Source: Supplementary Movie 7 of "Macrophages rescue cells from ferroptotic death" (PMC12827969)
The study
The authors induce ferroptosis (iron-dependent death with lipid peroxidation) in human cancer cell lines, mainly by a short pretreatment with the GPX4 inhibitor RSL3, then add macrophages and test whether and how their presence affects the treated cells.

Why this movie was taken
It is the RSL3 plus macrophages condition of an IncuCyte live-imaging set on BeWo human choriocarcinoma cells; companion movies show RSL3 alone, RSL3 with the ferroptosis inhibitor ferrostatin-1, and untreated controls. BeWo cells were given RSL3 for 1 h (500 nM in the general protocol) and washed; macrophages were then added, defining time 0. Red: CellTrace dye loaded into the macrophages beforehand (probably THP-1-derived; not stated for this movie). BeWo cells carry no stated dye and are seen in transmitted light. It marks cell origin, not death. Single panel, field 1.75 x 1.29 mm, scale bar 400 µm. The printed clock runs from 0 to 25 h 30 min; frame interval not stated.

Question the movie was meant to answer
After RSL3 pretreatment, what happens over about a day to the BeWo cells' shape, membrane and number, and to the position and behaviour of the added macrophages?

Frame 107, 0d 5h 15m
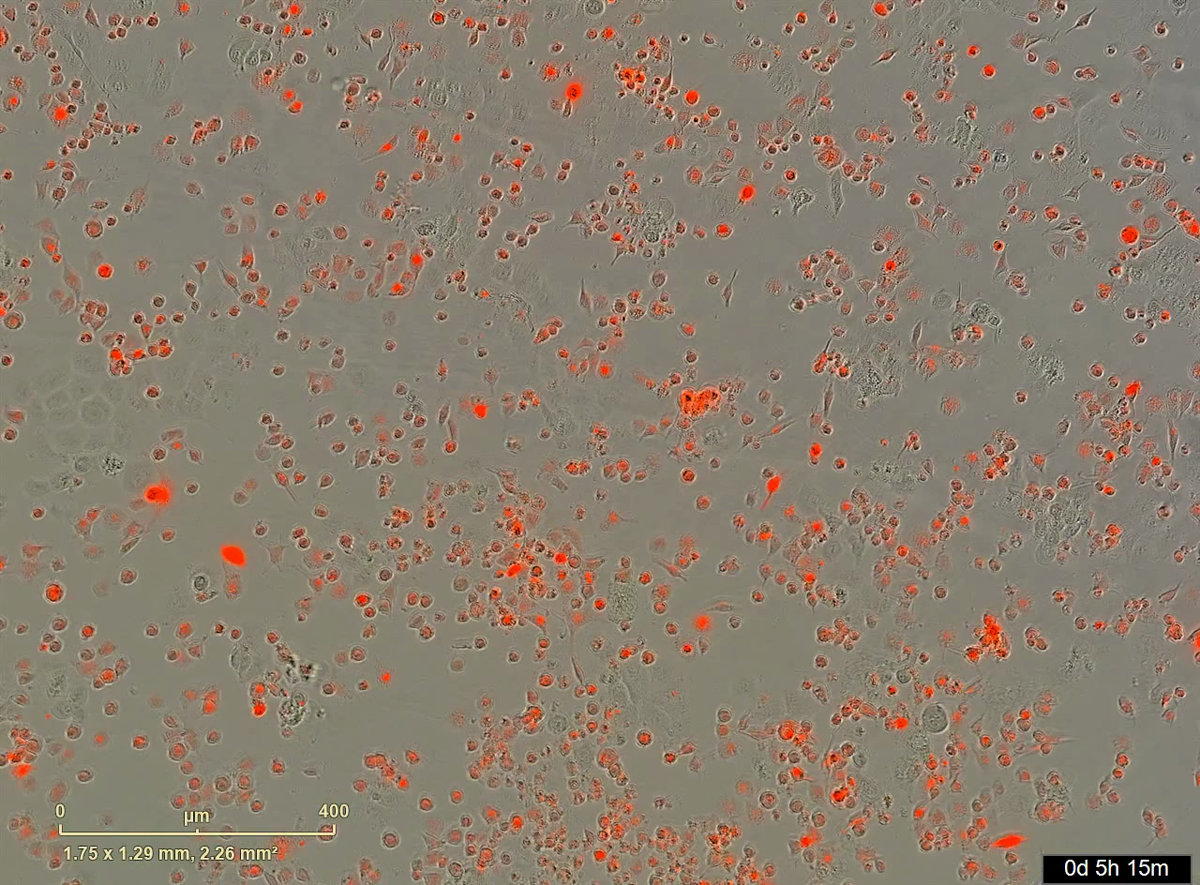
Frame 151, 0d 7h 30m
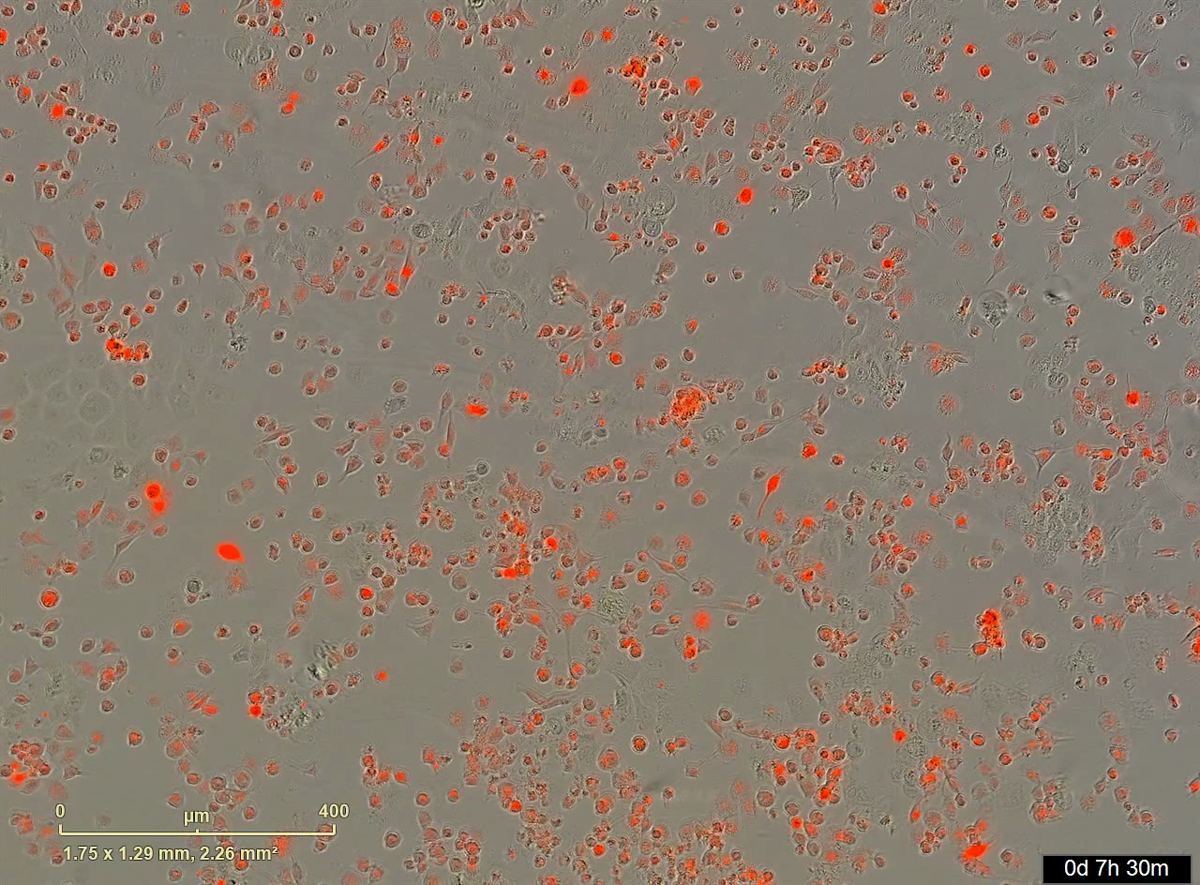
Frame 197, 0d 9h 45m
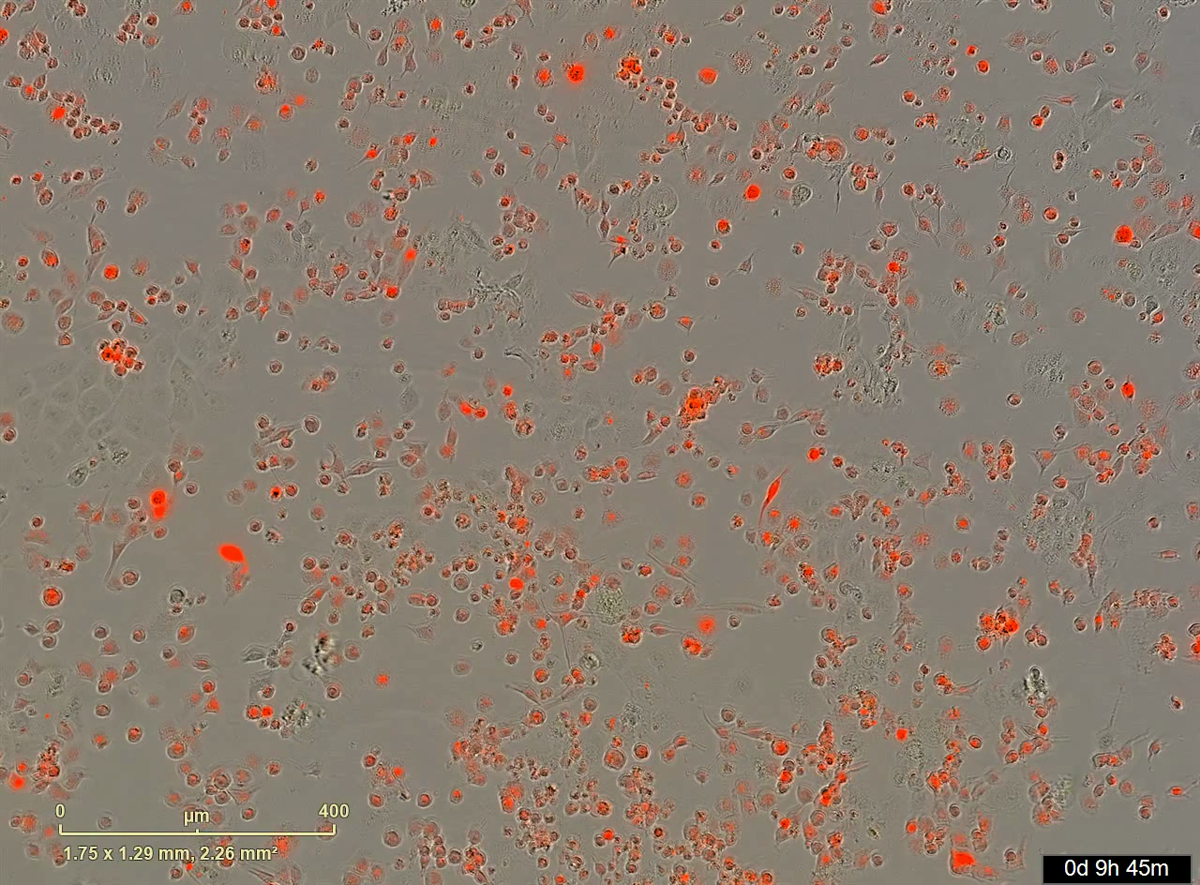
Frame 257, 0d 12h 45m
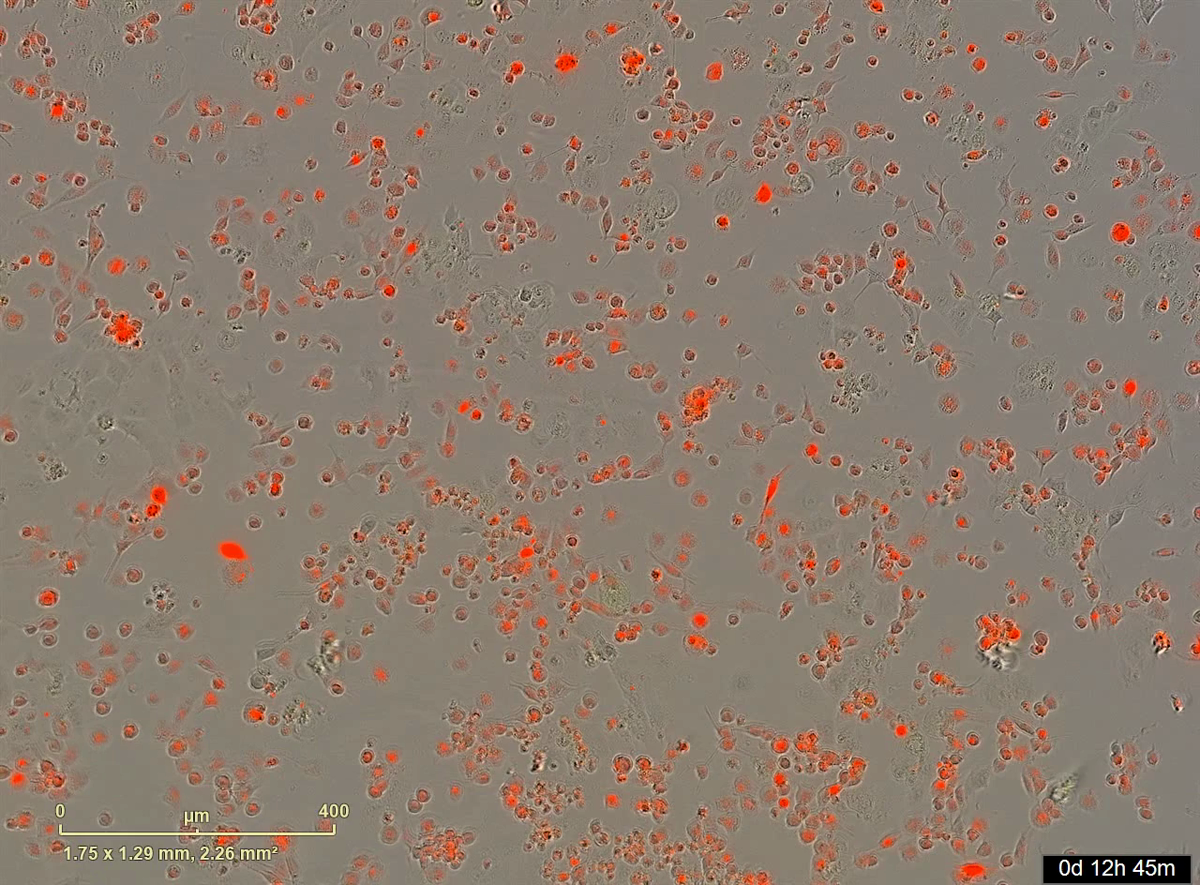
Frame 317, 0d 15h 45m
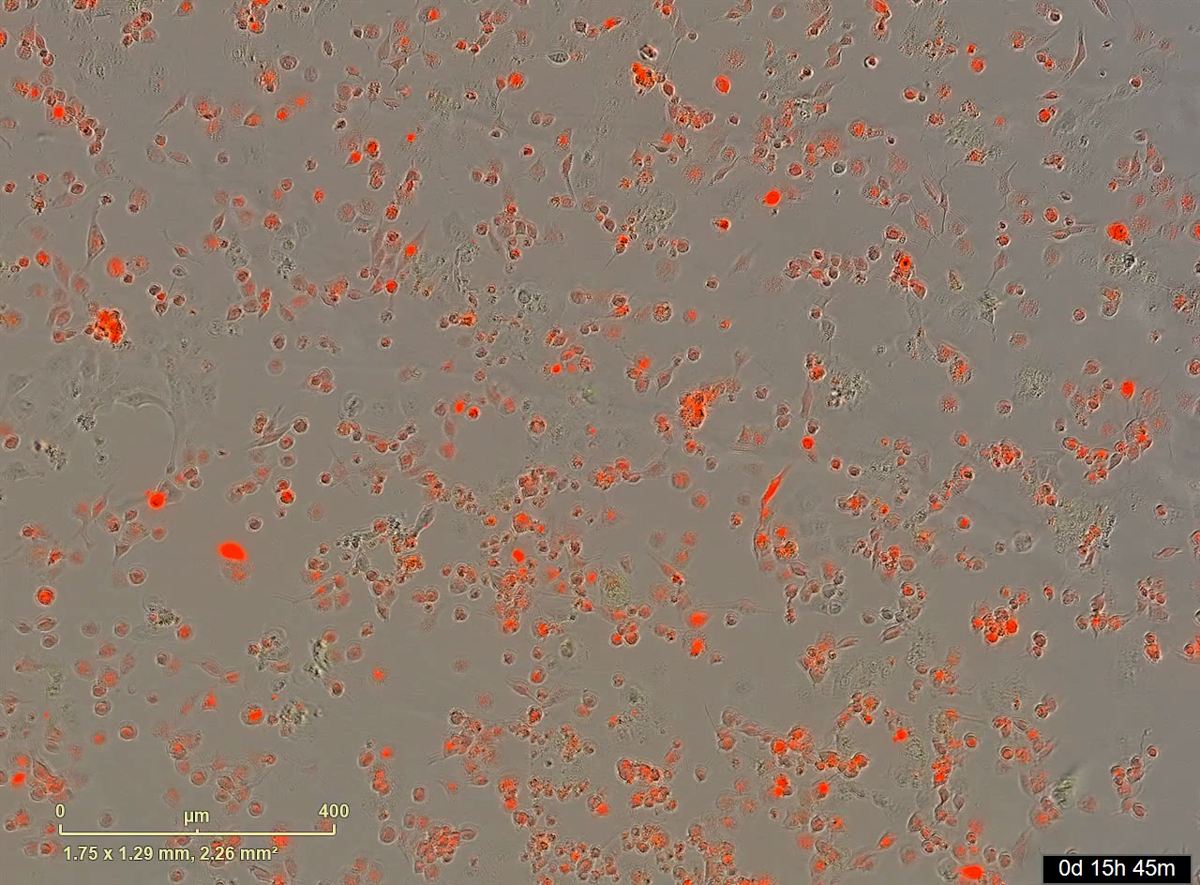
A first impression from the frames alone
Some granular BeWo remains carry a lasting olive-yellow signal that intact cells do not show. Seen: one granular body beside the lower-centre macrophages is distinctly yellow-green from about 3 h 45 min and looks more strongly coloured late in the movie. Other granular patches take on a similar tint from roughly 14 h. Intact flat BeWo areas and bare substrate stay grey. Knowledge: phase contrast is normally greyscale, so a localized tint suggests another overlaid channel or a display effect. Oxidized lipid-protein products and lipofuscin-like material can be autofluorescent. Inference: the movie may contain an undeclared readout of BeWo death, such as autofluorescence of oxidized remains, an unmentioned permeability dye, or macrophage dye mixing with green background. The background itself is strongly green at time 0 and fades over the first hours while these bodies keep their tint, which makes a uniform background alone less likely.

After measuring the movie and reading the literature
Some granular cell remains slowly turn yellow-green
In wells of tumour cells treated with RSL3, a minority of granular cells or remains slowly gain a yellow-green colour over a day, with or without macrophages, probably autofluorescence of damaged material recorded by a green channel the paper does not mention.

What cannot be tested comes first: there are no raw channels and no spectrum, and each condition is one well. The source of the colour is therefore inferred.

The colour itself is real. In the RSL3 plus macrophages movie a granular body, probably a BeWo cell or its remains, stays beside a macrophage group from 4.5 h. Its green excess over the surroundings rises from 3.7 to 10.9 at 12 h and 16.9 at 25.5 h. Local background is flat from 12 h and neighbouring macrophages show no matching green (maps). After correcting stage shifts, 33 of 37 stationary tinted patches in the field rise. Yet it is a minority feature: 26 of 147 textured, low-red objects carry it at the end.

The companion wells separate the explanations. With RSL3 alone, without macrophages or their dye, 12 of 67 objects are tinted, and 13 of 13 patches rise. Untreated cells give 0 of 58, and control cells with macrophages 2 of 71. Macrophage dye is thus not needed for the green. It may add to the red the main body gains after about 13 h.

Ferrostatin-1 gives an unclear answer. Only 2 of 74 stationary objects are tinted, but moving tinted spots are there from time 0 and end as numerous as in RSL3 alone (12 versus 11), with comparable tinted area, on damaged clusters. The tint cannot be called specific to ferroptosis.

The best reading is autofluorescence, green and red, in some damaged BeWo cells or remains. A green channel was evidently overlaid: background is green at time 0 and fades in three wells. The passages and Methods I read describe neither such a channel nor a dye for these wells. Fig. 3 shows grey and red only; Fig. 2 measures lipid peroxidation by BODIPY flow cytometry, without images. Oxidised lipid-protein products, flavins, medium uptake or an undeclared dye are not separated.

Growth after death is not established. In RSL3 alone the median tint doubles in one step at 15.0-16.5 h, beside a stage jump, and registration does not remove it; colour there is block-compressed. The main movie has no such step.

The nearest paper I opened, PMC11201805, already reports green, lipofuscin-like autofluorescence after 24 h of ferroptosis-inducing iron; hypochlorite-treated HeLa also brighten. What remains new is the setting: single RSL3-treated BeWo objects followed over time. The practical use is a warning that late green or red on debris need not be dye or engulfment.

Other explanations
1. Fading green background or display effect on textured objects (about 5%). Against: background flat from 12 h while the body rises 10.9 to 16.9; 0 of 58 textured untreated objects tinted.
2. Macrophage dye mixing with green (under 5% for green). Against: 12 of 67 objects tinted with no macrophages. It could supply the late red in the main movie (red/green 1.67 versus 0.69 in RSL3 alone; display scaling may differ). Overlying macrophages, uptake and dye transfer were not separated.
3. Undeclared dye, a permeability dye or leftover BODIPY-C11 (about 10%). Against: neither is described for these wells; BODIPY is described for flow cytometry; untreated cells are not coloured; 55 of 67 textured RSL3-alone objects lack tint. For: weak staining could be clipped by display scaling.
4. Medium component (riboflavin, serum material) taken up by damaged cells (about 10-15%). The fading green medium allows it; untestable here.
5. Video compression or focus change alone (under 5%). Explains part of the RSL3-alone step at 16.5 h; does not explain the gradual rise of 33 of 37 main blobs.

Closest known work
Nearest opened: PMC11201805 (passages): H9c2 cardiomyocytes given iron for 24 h gain 480-560 nm autofluorescence, read as lipofuscin-like, with lipid peroxidation and ferroptosis. Same: green autofluorescence within 24 h under ferroptotic stress. Differs: iron overload, flow cytometry, other cell type. Left as new: only the setting, i.e. individual RSL3-treated BeWo objects followed in time, a minority becoming tinted.
PMC6092379 (passages opened): E. coli, yeast and HeLa gain green autofluorescence under lethal stress (hypochlorite for HeLa); flavins proposed. Same general rise; no ferroptosis or tracking.
PMC5059874 (not opened, search text): green autofluorescence as lipofuscin measure with 4-HNE in B16 cells, senescence.
PMC10624656 (not opened, search text): lipofuscin-like autofluorescence in microglia confounds engulfment measurement.
PMC8590099 (not opened, search text): iron injection in the eye with lipid peroxidation, death and autofluorescence.

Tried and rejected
Mean green over all textured pixels hardly separates the wells (about 0.4 in main at 25.5 h, 0.56 in RSL3 alone, 0.64 in Fer1), since few objects are tinted. Total tinted area also catches macrophage halos in control+macrophages (83 per 10,000 px), so I moved to stationary low-red objects. Comparing tint strength with and without macrophages was dropped: display scaling and background differ (about 8 versus 1.9). Post-mortem timing was dropped as a claim: structure looked frozen by about 12 h in two of three RSL3-alone blobs, but the step at 16.5 h survives registration. Confocal Movie 1 offers no green test.

